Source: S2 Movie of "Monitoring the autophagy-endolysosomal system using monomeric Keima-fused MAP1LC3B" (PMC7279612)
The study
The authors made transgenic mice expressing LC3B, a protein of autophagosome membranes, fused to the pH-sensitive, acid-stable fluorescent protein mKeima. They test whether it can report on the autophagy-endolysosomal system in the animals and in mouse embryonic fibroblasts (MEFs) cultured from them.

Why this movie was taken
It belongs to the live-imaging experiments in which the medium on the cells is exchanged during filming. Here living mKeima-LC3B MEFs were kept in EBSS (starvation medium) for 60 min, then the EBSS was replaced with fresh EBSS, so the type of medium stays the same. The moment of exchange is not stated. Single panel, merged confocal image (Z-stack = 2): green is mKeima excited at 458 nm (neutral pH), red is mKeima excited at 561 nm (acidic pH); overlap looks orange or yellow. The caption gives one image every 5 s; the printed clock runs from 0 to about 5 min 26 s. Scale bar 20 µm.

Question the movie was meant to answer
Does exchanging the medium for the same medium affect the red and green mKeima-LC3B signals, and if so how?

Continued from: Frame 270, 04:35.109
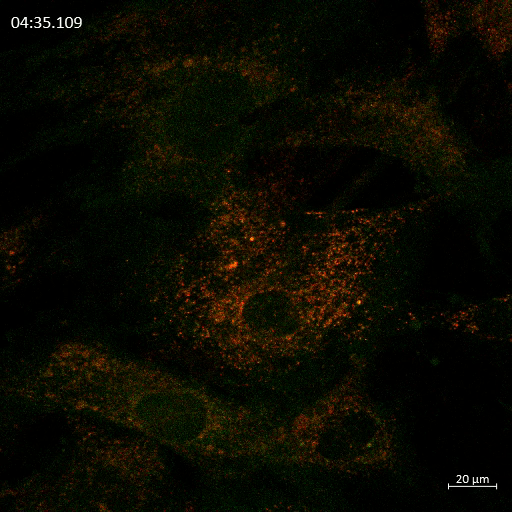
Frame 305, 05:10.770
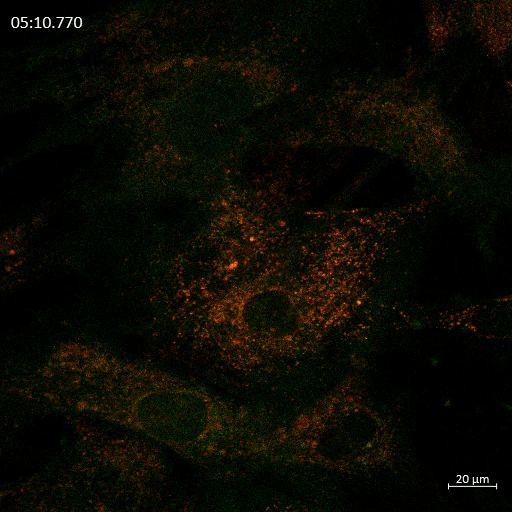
The starved fibroblasts keep their LC3B in acidic vesicles for another 35 s, now about 4 min 35 s after the first disturbance. No population trades 561 nm for 458 nm signal, so V-ATPase pumping probably still matches proton leak. The clearest effects that could belong to the exchange therefore remain those of the first minute: displacement of the layer, a brief acid-weighted shift and the lost upper-right protrusion. Slow changes in autophagic flux would need longer filming.

The central cell's fine puncta jostle around the fixed elongated cluster with unchanged number and balance. The travelling acid-weighted punctum covers a last 3 µm or so and stops close to the central cell, more than 20 µm from where it started over 3 min earlier. Whether it still lies in the neighbour's process or has reached a contact with the central cell cannot be seen.

The dual-signal punctum at the central cell's right edge keeps its brightness within frame-to-frame variation. The neutral-weighted spot beside the lower-right nucleus is still present, as it was at the start, without clearly acidifying; this mildly favours a stable aggregate, though an unfused autophagosome is not excluded.

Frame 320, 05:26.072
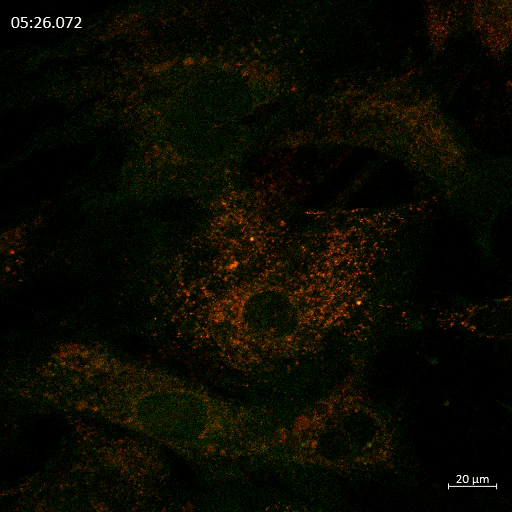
The starved fibroblasts end the movie with their LC3B still in acidic vesicles, about 4 min 50 s after the first disturbance, and no population has traded 561 nm for 458 nm signal. The central cell's puncta match the first frame in number, brightness and acid-to-neutral balance, and jostle around a rounder but clear nucleus and the fixed elongated cluster. The dual-signal punctum at its right edge keeps a strong neutral component, so it has neither acidified nor been lost.

The acid-weighted body about 6 µm wide beside the lower-right nucleus persists. It is probably a cluster of autolysosomes, though one enlarged organelle is possible. The neutral-weighted spot on the other side of that nucleus persists too, its identity unresolved. The punctum that crossed the gap from the right neighbour rests near the central cell, and the lost upper-right protrusion has not regrown.

If the exchange occurred near 35 s, EBSS-for-EBSS replacement disturbed these cells briefly and mechanically but caused no visible lasting pH shift. V-ATPase activity is inferred, not measured; small luminal pH changes and autophagic flux would need calibrated ratios and longer filming.

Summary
In these starved fibroblasts, LC3B moves from cytosol onto autophagosomes. When these fuse with lysosomes, mKeima-LC3B enters acidic lumens that V-ATPase normally maintains. After an hour in EBSS, the central cell already held dense, acid-weighted puncta around its nucleus, probably autolysosomes and late endosomes, while diffuse neutral signal in nuclei and cytoplasm marked LC3B not delivered to acid.

This pool held steady to 30.571 s. At 35.661 s the layer left focus for part of one exposure, so the upper and central cells lost about half of both signals; they recovered by 40.767 s. A second, longer displacement from 45.857 s dimmed nearly every cell and reversed by about 01:11–01:16. With it, puncta in most cells became more acid-weighted, by about a fifth in the central cell at 50.947–56.037 s, because 458 nm signal fell more than 561 nm signal; this was gone by about 01:26. A protrusion at the upper-right edge disappeared between 40.767 and 56.037 s and never returned, probably retracted or lifted off by flow.

From 01:26 to 05:26 the vesicles jostled locally and kept their original balance, while one acidic vesicle travelled across a gap between cells. Stable acidity suggests that proton pumping kept matching leak, but neither was measured, nor was autophagic flux.

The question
Partly. EBSS-for-EBSS exchange had no visible lasting effect on either mKeima signal, provided it occurred near 35 s, which the movie does not state. Its effects were transient: loss of both signals by displacement, and a short acid-weighted shift that may be unequal focus of the two excitations or a real, mild acidification. Companion movies support an effect of handling. DMEM-for-DMEM exchange shows similar dimming at a similar clock time with a similar shift, whereas DMEM left unchanged shows no such dip. Adding chloroquine in EBSS instead makes the 561/458 ratio fall about fivefold within 40 s, so a large alkalinization would have been seen here. From 01:26 to the end the central puncta match 00.000 in number, brightness and balance. Because mKeima has a pKa near 6.5 (PMC6936337), small changes deep in the acidic range could still be missed.

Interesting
1. An acid-weighted vesicle leaves the right neighbour's cluster near 01:35 and crosses more than 20 µm toward the central cell, at about 0.13–0.15 µm/s with a pause near 03:00–03:25, followed by a second. Movement is certain; motor transport is likely but not shown. Nocodazole and a membrane or microtubule label would test it.

2. An acid-weighted body about 6 µm wide left of the lower-right nucleus becomes nearly half again as bright at 561 nm by about 01:47, then stays. It could be autolysosomes clustering or enlarging by fusion. Confidence is low, because that whole cell also brightened and height may contribute; full z-stacks with LAMP1 labelling would tell.

3. The neutral-weighted spot beside that same nucleus is present from first frame to last without clearly acidifying. It may be an LC3B aggregate, an unfused autophagosome or a poorly acidified lysosome. A lipidation-deficient G120A mKeima-LC3B control, p62 and LAMP1 labelling could separate these.

4. The cells differ: the lower-left cell has more diffuse neutral signal, including in its nucleus, than the punctate central cell, at baseline and at the end. Lipidation, delivery to lysosomes or reporter expression may differ. Whole-cell acid-to-neutral ratios normalised to total reporter, with and without bafilomycin A1, would test this.

